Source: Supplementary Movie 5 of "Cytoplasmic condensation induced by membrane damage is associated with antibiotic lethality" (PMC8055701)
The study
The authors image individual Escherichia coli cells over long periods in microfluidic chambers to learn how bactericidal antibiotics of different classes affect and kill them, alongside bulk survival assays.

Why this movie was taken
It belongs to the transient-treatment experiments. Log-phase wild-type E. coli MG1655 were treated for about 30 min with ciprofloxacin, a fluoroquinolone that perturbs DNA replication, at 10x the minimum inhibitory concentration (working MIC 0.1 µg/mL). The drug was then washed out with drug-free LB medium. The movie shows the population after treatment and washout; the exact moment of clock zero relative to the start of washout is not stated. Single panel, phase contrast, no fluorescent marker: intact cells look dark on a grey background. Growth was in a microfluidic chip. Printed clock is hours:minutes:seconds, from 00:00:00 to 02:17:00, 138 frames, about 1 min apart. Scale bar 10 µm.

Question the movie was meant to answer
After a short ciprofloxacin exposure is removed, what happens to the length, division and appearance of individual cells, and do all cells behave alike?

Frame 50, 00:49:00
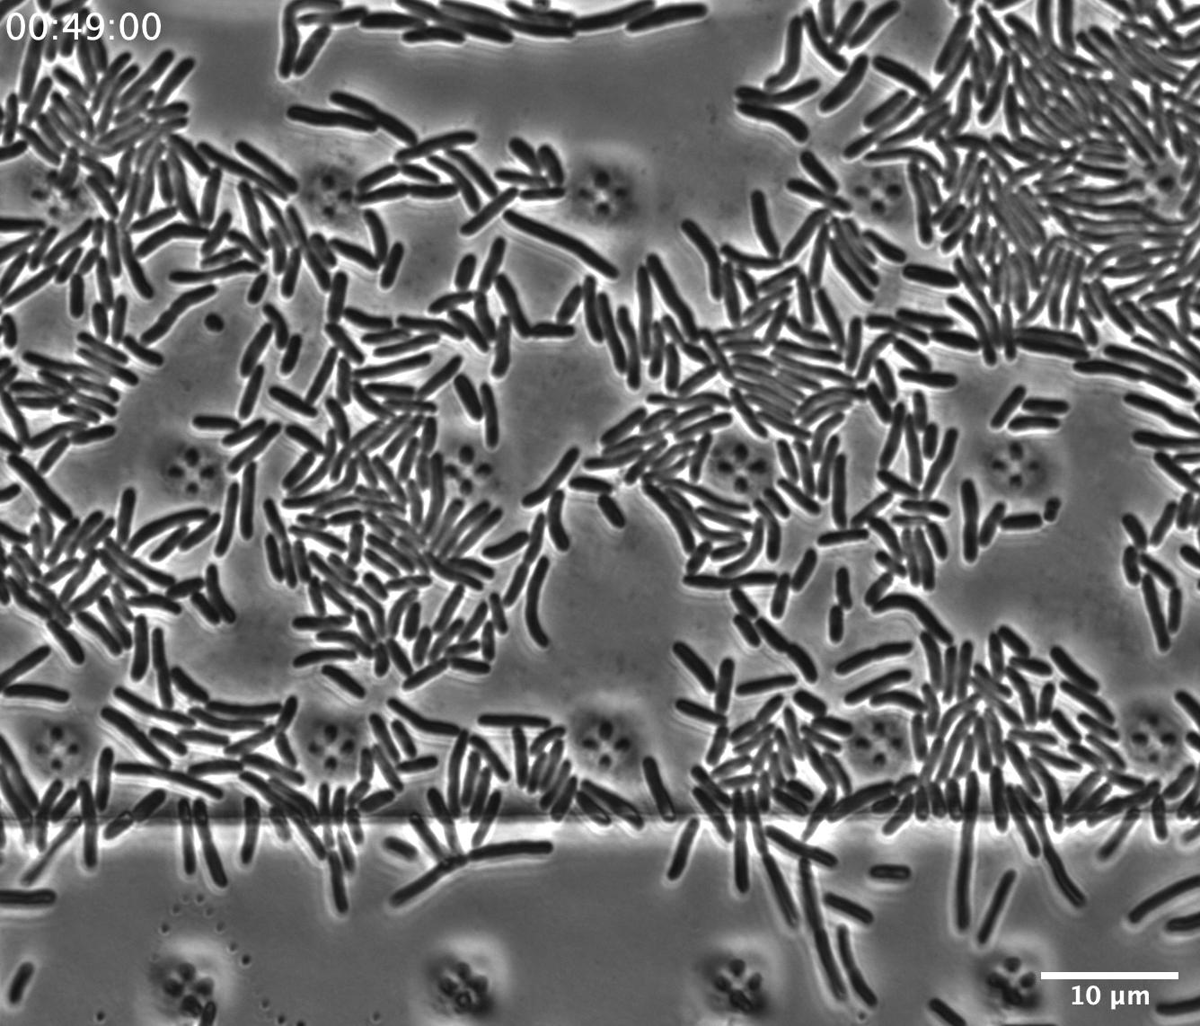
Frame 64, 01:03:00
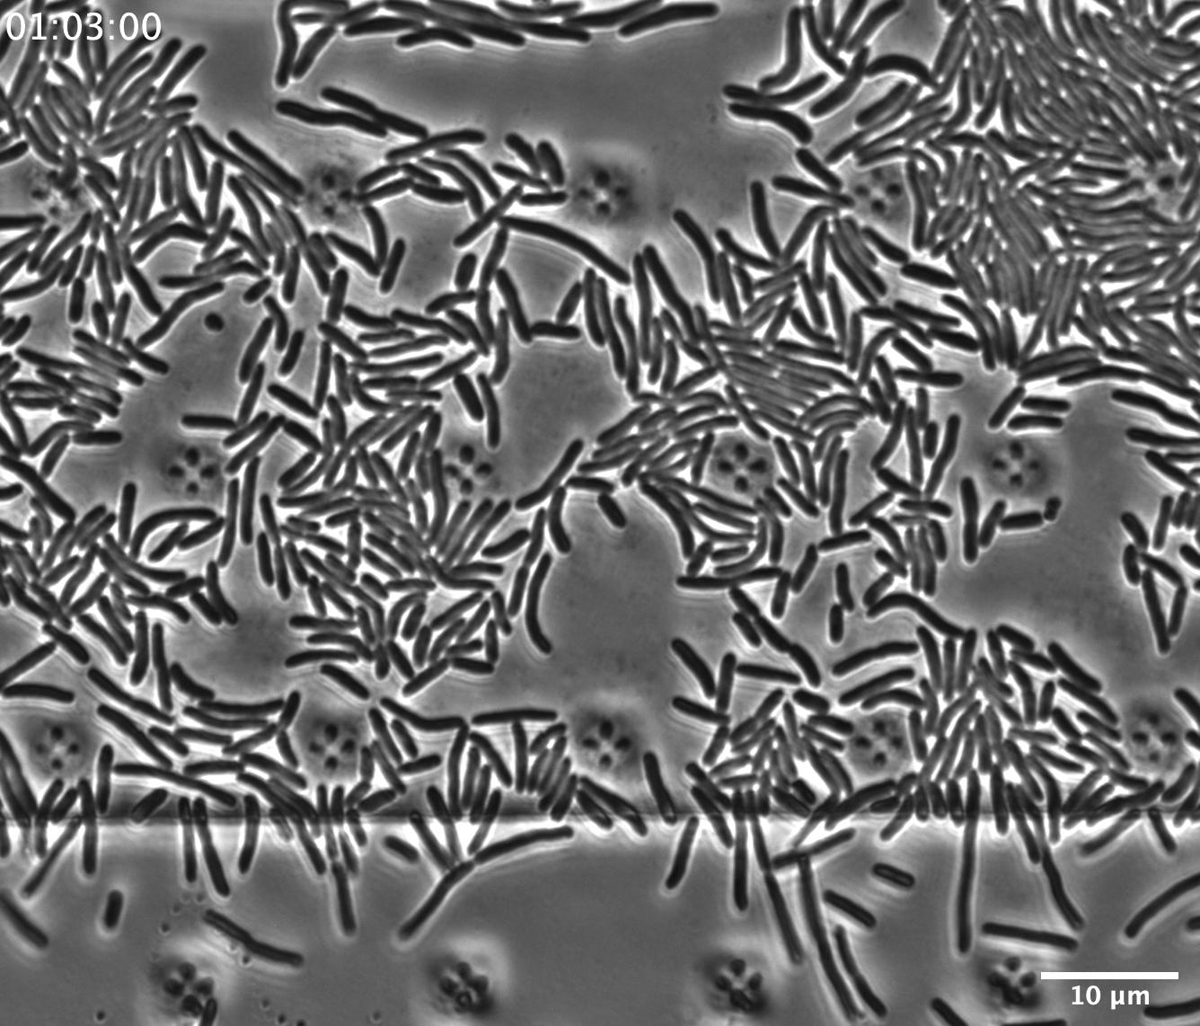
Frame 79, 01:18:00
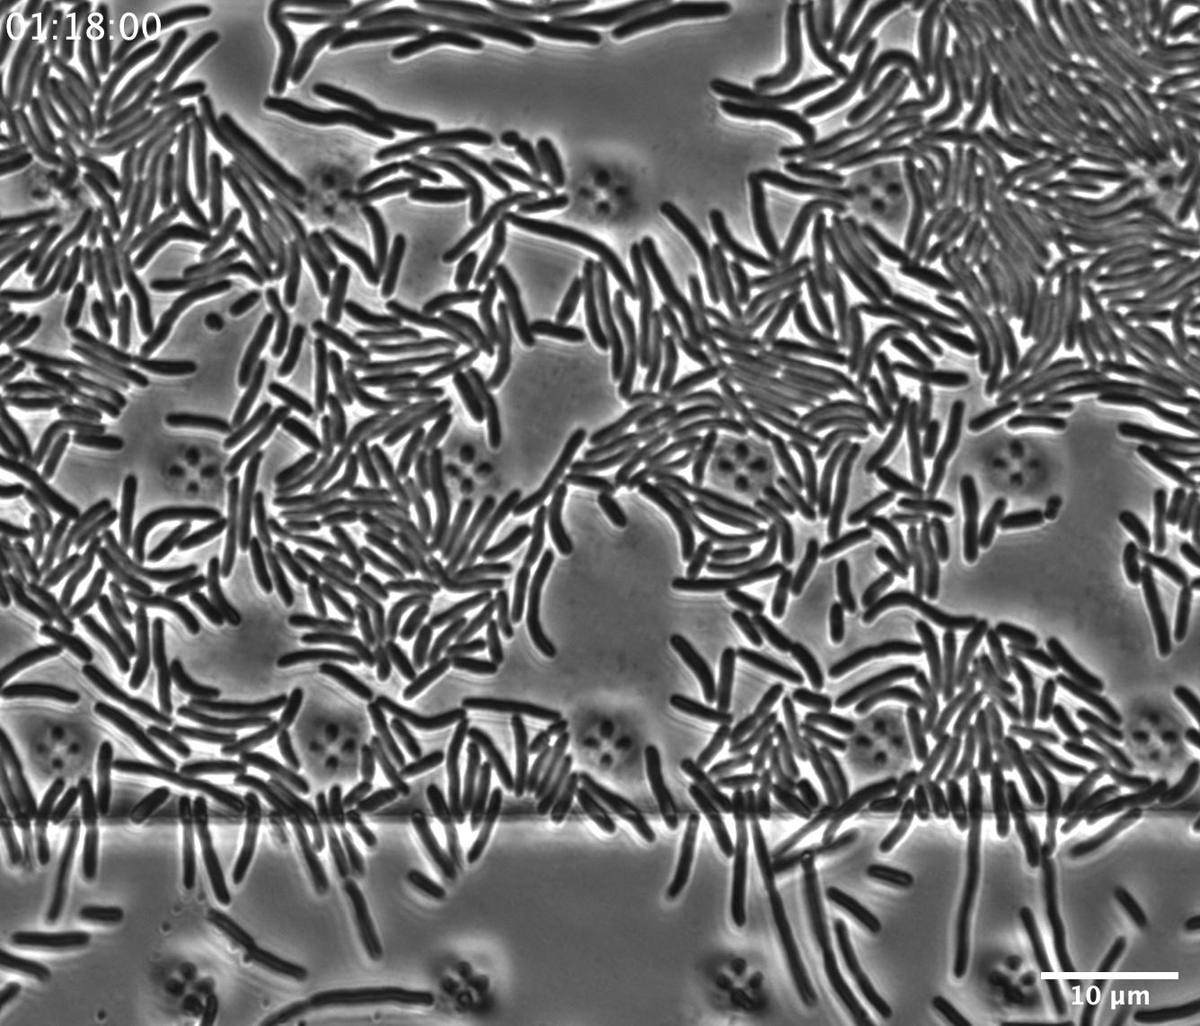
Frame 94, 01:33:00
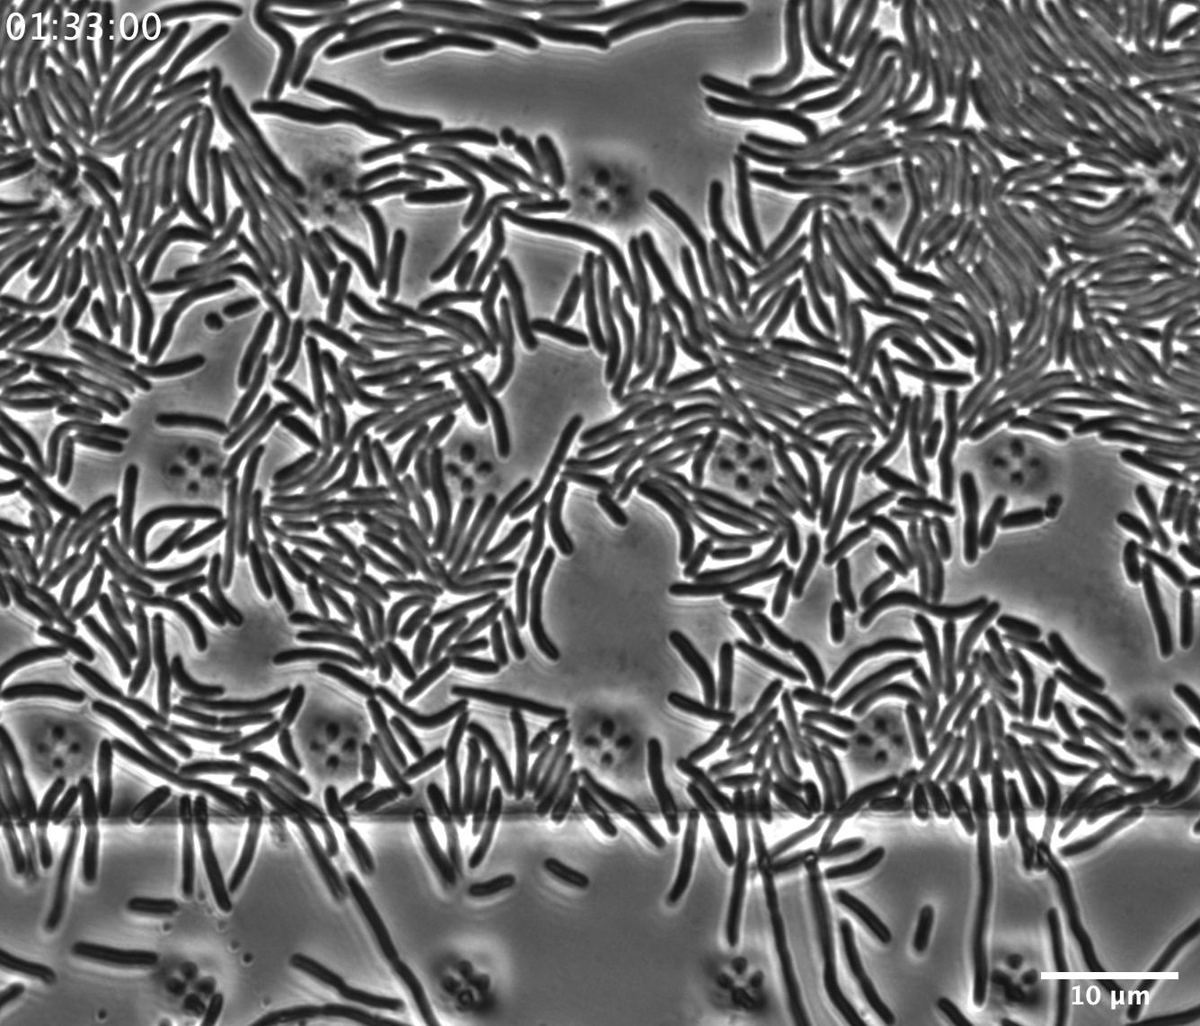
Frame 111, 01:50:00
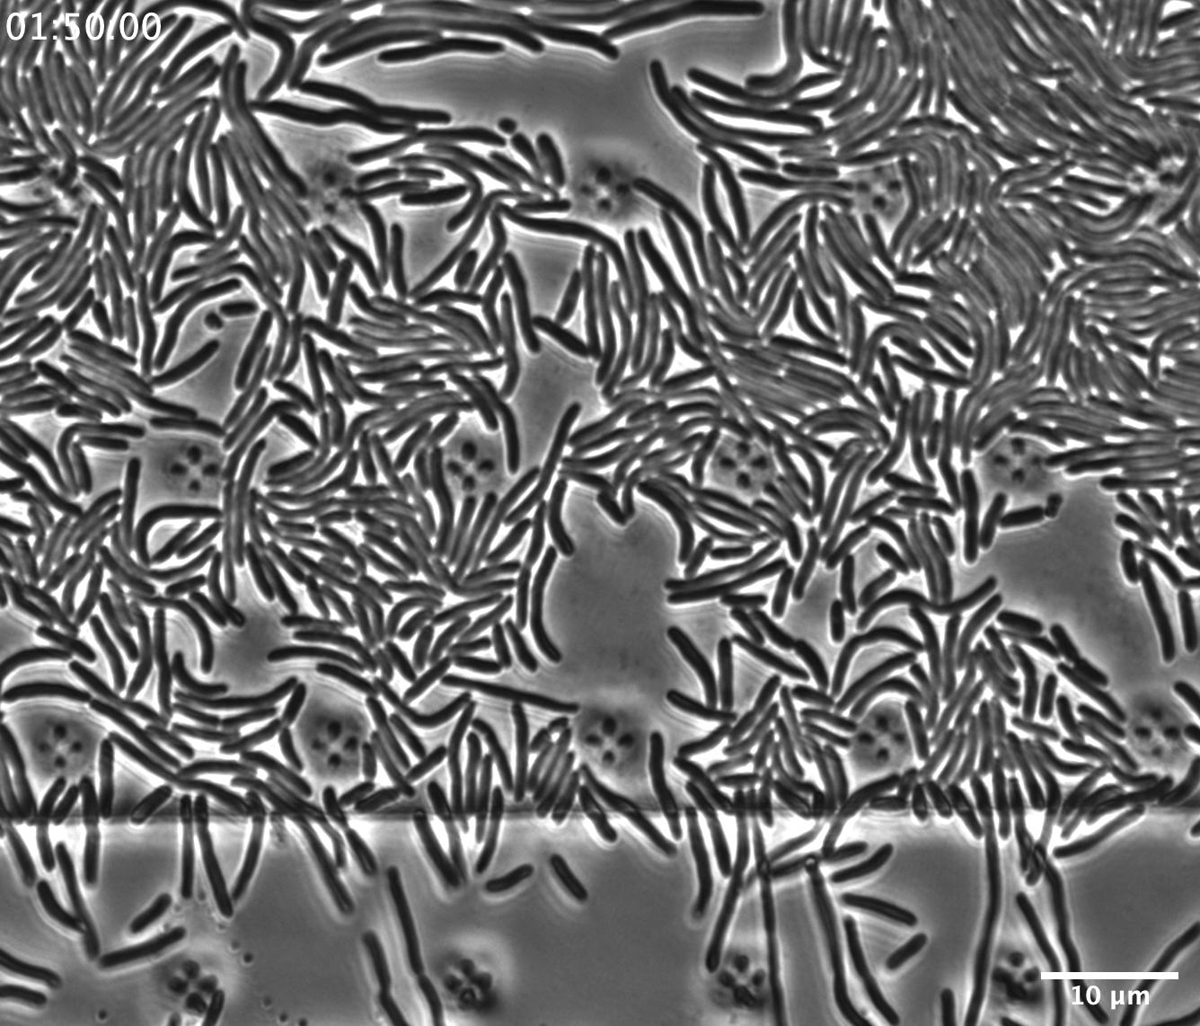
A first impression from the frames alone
A small round bud is cut off at one pole while midcell septation is rare elsewhere. In frames, as followed in the notes: a short rod narrows near its free pole, the bud rounds up, and it separates as a body about 1 µm across that stays small. Established in other work: SulA blocks FtsZ generally, and nucleoid occlusion blocks rings over DNA. Inference: septation at a probably DNA-free pole points to chromosome position as one cause of the midcell block, or to a cell with low SulA. The parent is short, so this need not be the tip budding of long filaments.

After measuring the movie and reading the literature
One drug-recovering cell pinches off a small end
After a short ciprofloxacin treatment, one followed E. coli cell slowly cut off a bud about 1.2 micrometres long from its end that did not grow in the next 30 minutes; whether the bud lacked DNA, and whether the drug caused it, were not tested.

What could not be tested comes first. These movies have no DNA, FtsZ or SulA marker and no long untreated control, and I made no full census of septa, so the proposed cause stays open.

The event itself is real, in one cell. A rod beside the upper central post can be followed from the first frame. It is one daughter of a cell that separated near its middle within about 25 minutes. Its free tip is smooth until about frame 60. A notch then appears roughly a third of the way along, and the neck narrows from 0.93 to about 0.57 um by frame 81. The bud is free by frame 108, at 1.20 x 0.90 um, and does not grow in the remaining 30 min. It lies at the pole older than the last division site. A touching cell is ruled out by the continuous outline; a membrane bleb is unlikely because the bud is as dark and nearly as wide as the rod. Drift is negligible.

Several results go against the stronger reading. A cell near (1080,670) cleaves close to its middle at frames 96-111, so the score I have is one polar and at least one midcell late event, not a rule. A non-growing ovoid is already present in frame 1, and small bodies are present at the start of Movies 2, 4 and 7, some perhaps debris; such bodies need not come from recovery. No second polar bud was seen forming in those three movies, though sampling was sparse. The bud is also large: about a third of the cell length, against up to 20% of cell volume quoted for minicells. Its apparent late shrinkage is shared by the ovoid and is not trusted.

I rate a DNA-free minicell as somewhat more likely than not (0.55), an arrested small cell holding DNA next (0.35). Chromosome position and low SulA cannot be told apart.

The source paper plots this experiment in Fig. 3f,g, which I viewed: lengths pooled over all progeny, no polar buds. Text and supplement keyword searches found no mention; other figures and the supplementary figure pages were not opened. The nearest paper opened describes old-pole minicells in a minC mutant under streptomycin; a review gives a wild-type minicell rate below 0.03%. Asymmetric division under low ciprofloxacin appears in an abstract. What remains new is a single wild-type example after washout: a lead for a nucleoid-stained count, not a finding by itself.

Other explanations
1) Asymmetric division giving a small cell that holds DNA, whole or cut, but is arrested by damage: about 0.35; favoured by the large bud, and not excludable without a stain. 2) Within either reading, drug-independent: a non-growing 1.53 x 1.14 um ovoid at (214,323) is already there at frame 1, but that frame is after treatment. Against: wild-type minicells are quoted below 0.03%. Undecided. 3) Membrane bulge or bleb, about 0.05: unlikely because bud (mean intensity 35-42, width 0.97 um) is as dark and wide as the rod. 4) Separate cell touching the pole, <0.02: smooth continuous tip in frames 18-60. 5) Chromosome position versus low SulA: not separable. The late near-midcell cleavage shows that midcell is not closed in every cell.

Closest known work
Nearest opened: PMC6147132 (keyword passages): minicells bud from E. coli poles, mainly the old pole, more under streptomycin in a minC mutant, very infrequent in wild type. Same: small non-growing body from an old pole after an antibiotic. Left as new: only one wild-type example after ciprofloxacin washout. PMC4396457 (keyword passages): review; misplaced Z-rings give minicells or guillotined nucleoids, wild-type rate <0.03%. Abstract openings only, not opened: PMC9839882, asymmetric division in plasmid-free cells under sub-inhibitory ciprofloxacin or cephalexin; PMC7376268, residual divisions then filaments and anucleate cells on DNA synthesis block; PMC6414640, ofloxacin persisters filament then normalise. Recalled, not found by search and untested: tip budding of ciprofloxacin filaments, asymmetric division of DNA-damage filaments, division placement around nucleoids giving DNA-less cells. These may already cover this case.

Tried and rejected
Automated search for small bodies: most main-movie hits were dark dots of the posts; by eye only the ovoid at (214,323) and a ~1.9 um cell at (1049,509) were free small bodies at frame 1. Bud shrinkage rejected as a finding: the ovoid and post dots shrink too as neighbours crowd in. Slow constriction (about 40 min) not claimed: n=1 and the neck plateau is near resolution. Pre-existing touching cell rejected by frame-by-frame views.

